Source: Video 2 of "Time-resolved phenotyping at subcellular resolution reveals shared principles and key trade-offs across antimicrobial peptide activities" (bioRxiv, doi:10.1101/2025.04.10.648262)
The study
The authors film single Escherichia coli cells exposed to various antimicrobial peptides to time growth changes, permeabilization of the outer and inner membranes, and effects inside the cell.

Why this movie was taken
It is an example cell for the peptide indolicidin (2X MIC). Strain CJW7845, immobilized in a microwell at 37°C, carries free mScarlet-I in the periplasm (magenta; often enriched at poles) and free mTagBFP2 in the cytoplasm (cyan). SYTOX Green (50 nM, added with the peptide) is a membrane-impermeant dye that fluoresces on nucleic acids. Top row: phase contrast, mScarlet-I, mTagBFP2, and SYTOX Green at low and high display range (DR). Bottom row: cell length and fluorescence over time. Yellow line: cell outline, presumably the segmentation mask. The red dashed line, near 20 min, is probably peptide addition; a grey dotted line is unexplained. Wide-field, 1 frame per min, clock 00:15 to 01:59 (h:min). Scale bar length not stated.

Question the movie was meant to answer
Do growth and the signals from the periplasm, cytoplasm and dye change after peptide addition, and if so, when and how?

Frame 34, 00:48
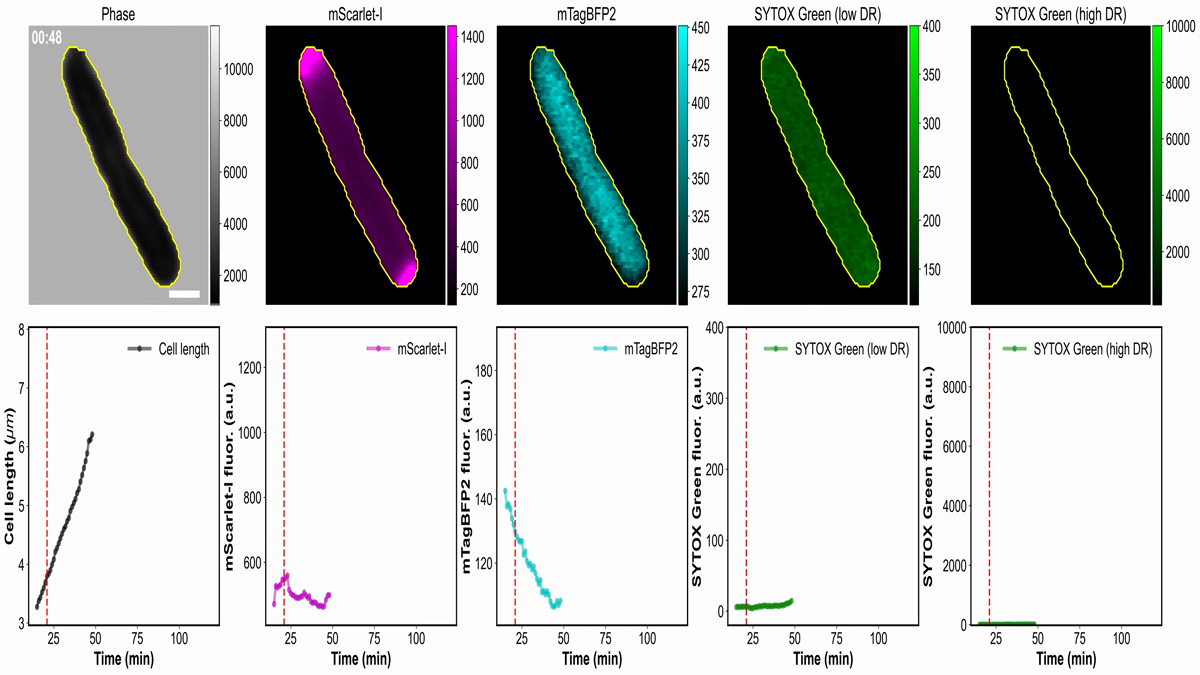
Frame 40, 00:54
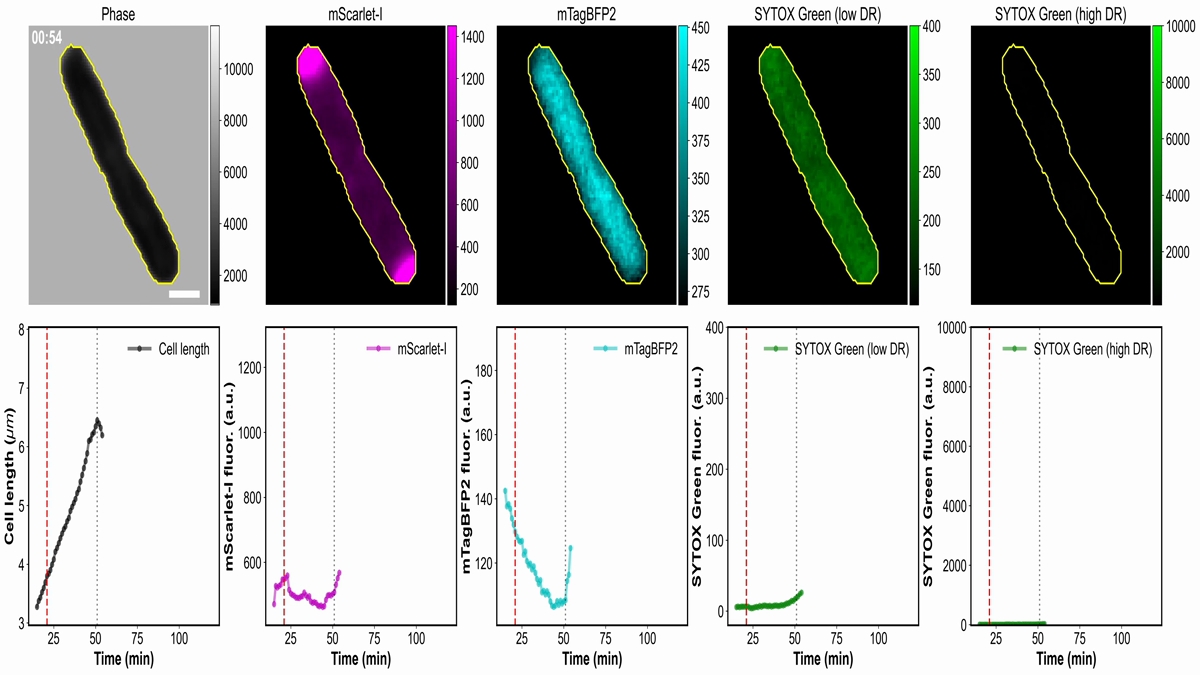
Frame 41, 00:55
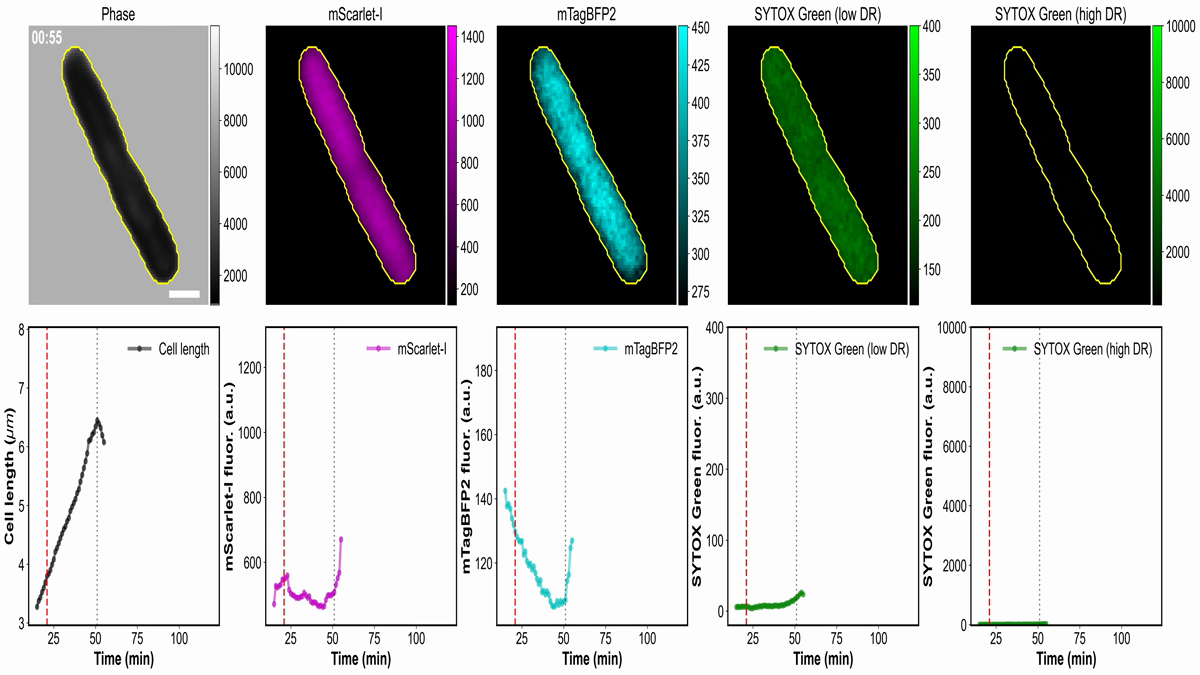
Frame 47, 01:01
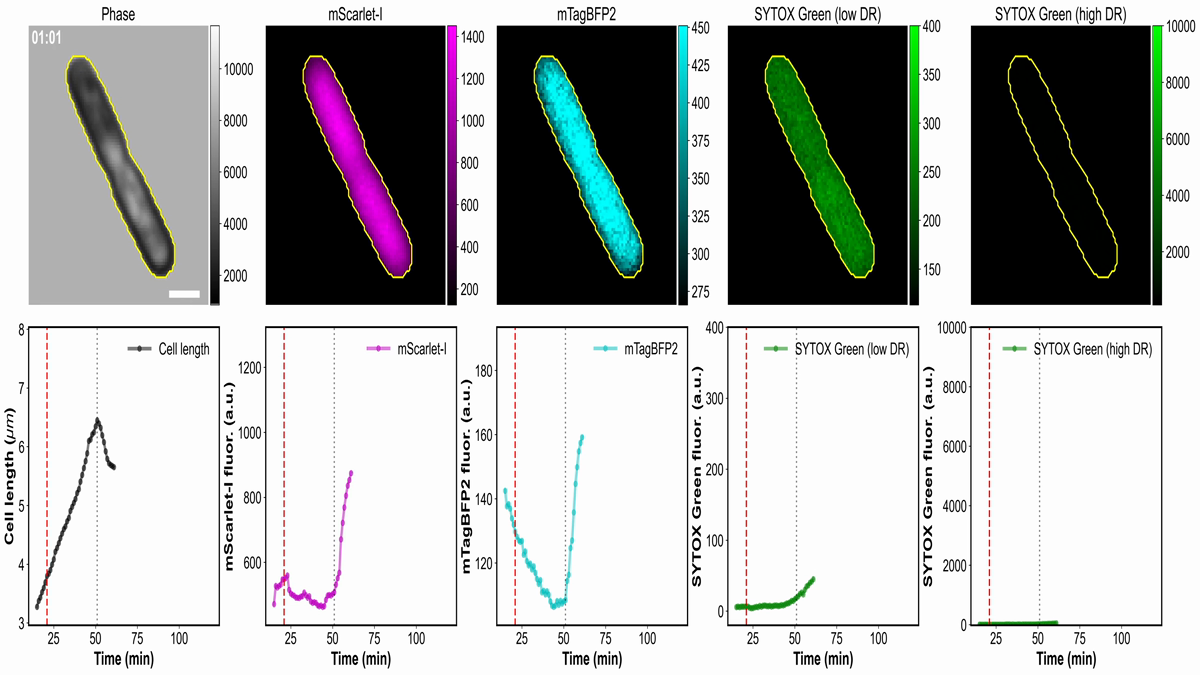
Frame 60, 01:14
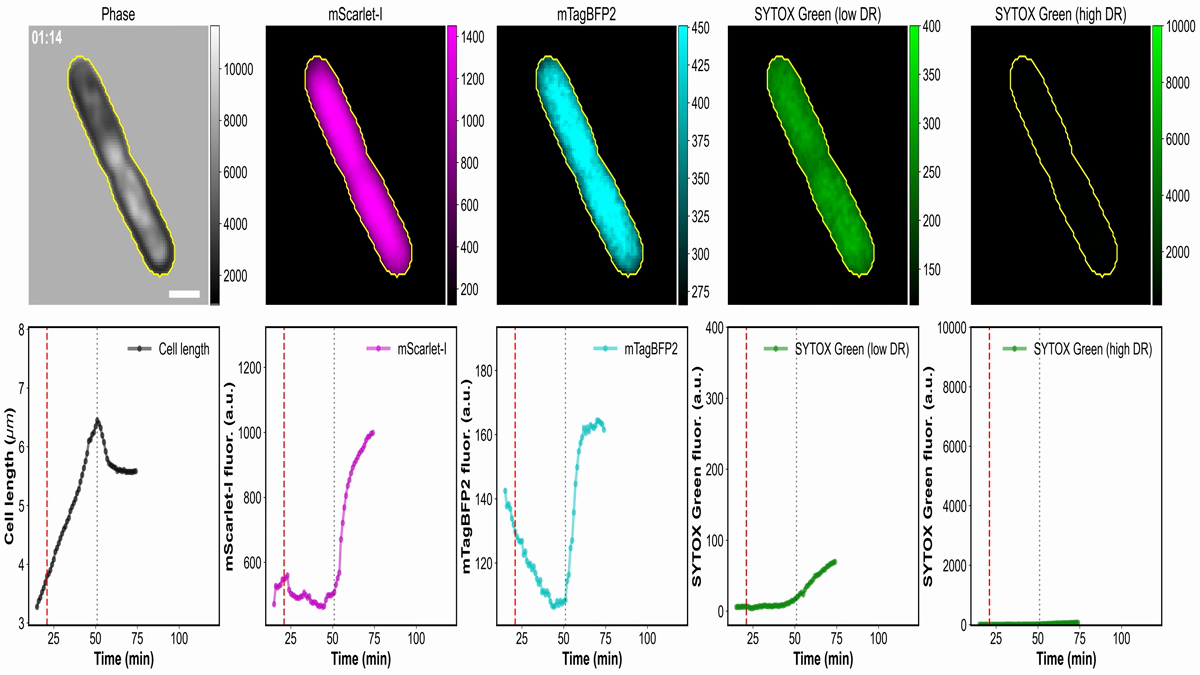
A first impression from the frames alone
Periplasmic protein appears to enter the cytoplasm within one minute, while the cell keeps both proteins and stains weakly with SYTOX Green. Frames: between 00:54 and 00:55 mScarlet-I leaves both poles and becomes brightest along the cell axis. Mean mTagBFP2 does not fall, mean mScarlet-I rises, and SYTOX Green is only about 25, reaching about 138 an hour later. Established knowledge: mScarlet-I is about 27 kDa and SYTOX Green is below 1 kDa, so an inner-membrane hole that passes the protein should also pass the dye. Inference: the inner membrane opens while the outer membrane still holds protein and limits dye, or the dye enters but indolicidin occupies its nucleic-acid sites. These two options have different meanings for how the peptide kills and for using SYTOX Green as a permeabilization readout.

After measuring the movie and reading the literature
Inner membrane opens first; outer membrane slows dye
In one bacterium treated with indolicidin, a protein normally kept between the two membranes spills into the cell interior within one minute while both marker proteins stay inside the cell and a dye enters only slowly, as the source paper already says about this same movie.

E. coli has two membranes. Here a red protein marks the space between them, a blue protein marks the interior, and a green dye lights up on nucleic acid. The first reader saw the red protein enter the interior within a minute, with no protein loss and little dye.

Untested first: no inner-membrane marker, no outer-membrane opening after mixing, and no test of indolicidin competing with the dye. The movie cannot supply these, so the cause of the weak dye signal is inferred.

What is seen, in 1 of 1 cell: between 00:54 and 00:55 the polar red pools fall from 216 to 134 display units and the mid-cell core/edge ratio jumps from 0.87 +/- 0.02 to 1.36. Outline area is unchanged. Red and blue means rise. Dye is 25 then 24 across the event and 138 at the end. Red bleed-through into green is about 1%, too small to matter. In the one cecropin A cell, both proteins vanish and dye reaches about 7000.

The best explanation is that the inner membrane opens to protein while the outer membrane holds protein and slows dye. The authors score 0 of 103 indolicidin cells as losing the outer membrane. Masking of nucleic acid by indolicidin stays possible: indolicidin was not among the six labelled peptides. Two results count against a simple barrier account. The population dye signal for indolicidin turns down after about 55 min, although this cell's keeps rising. And dye begins to rise at 47 min, before proteins mix. I lowered the barrier claim to 75%. Blue signal also falls late; bleaching and slow leak were not separated.

This is the authors' own result. Their text describes this movie in these terms and concludes that the outer membrane is a barrier to small dyes. Fig 2E and 2G plot this cell, and the Discussion warns about dye as a bulk readout. The closest other paper opened, on LL-37, shows the opposite order: protein leaves the cell first, then dye enters. Nothing in the finding is left as new.

Two small details remain, each from one cell. Dye rise and the length peak (51 min) precede mixing, which may mean stepwise leakage. And the figure's peptide-addition arrow looks 15 min late: the figure's peak and flip are at 36 and 40 min against 51 and 55 on the movie clock, yet addition stays at about 22, while raw green steps up at clock 23. The delay from addition to mixing would be about 34 min, not 18. Population data were not checked for this.

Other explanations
1. Dye enters freely but indolicidin occupies nucleic-acid sites: about 15% as main cause, with a further share possible as a contributor. For: indolicidin binds DNA in vitro, by titles in the paper's reference list (Hsu 2005, Ghosh 2014; neither opened); the population SYTOX mean tops out low and falls. Against: steady rise in this cell; HBD-3 and Tur1B, other type B peptides, also give slow dye at first; six labelled peptides (CecA, Tac1, LL-37, PR-39, Bac7, DJK-5) anticorrelate with DNA (Fig 4C), but indolicidin is 0 of those 6. Not excluded.

2. mScarlet-I outside an intact cytoplasm (collapsed periplasm, invaginations): about 4%. Against: core/edge 1.4 along the mid-cell, a volume-filling pattern, versus 0.87 before. Wide-field imaging cannot rule it out.

3. Artefact (splice, segmentation, saturation, bleed-through): under 1% for the relocation. It persists to the end, area is unchanged at the event, bleed-through is about 1%, and the authors' kymograph has the same flip.

4. Outer membrane also opens to proteins at the event: under 2%. No drop in either protein; slow leak later is not excluded.

5. Dye simply limited by its low 50 nM supply: not a sufficient cause, since the same assay reaches about 7000 in Video 1.

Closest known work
Nearest: the source preprint itself, PMC13420454 (opened via the supplied PDF): same cell, event and explanation. Nothing in the finding is left as new; only the competition rival is untested there.

PMC5509375, LL-37 (passages opened): same kind of single-cell assay (periplasmic GFP and SYTOX Green in E. coli). Order differs: GFP leaves the cell first and SYTOX rises within 5 min, with shrinkage.

PMC6338858 (LL-37) and PMC8096433 (colistin): only search openings seen, papers not opened. They concern cytoplasmic-membrane damage by other drugs; no conclusion is drawn from them.

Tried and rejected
First mask script failed and was rewritten. First curve digitisation was contaminated by legend and reference lines and replaced; the first two points of the Video 1 digitisation are corrupted and unused. Rejected as causes of the relocation: saturation, re-segmentation, spliced frame, red-to-green bleed-through. A SYTOX step at relocation was not found. A dye-addition step at clock 37 was not found; it is at 23. My earlier use of 'no plateau' as general support was withdrawn because the population mean in Fig S2D turns down. Literature searches surfaced no earlier report of this relocation for indolicidin, within open titles and abstracts only.

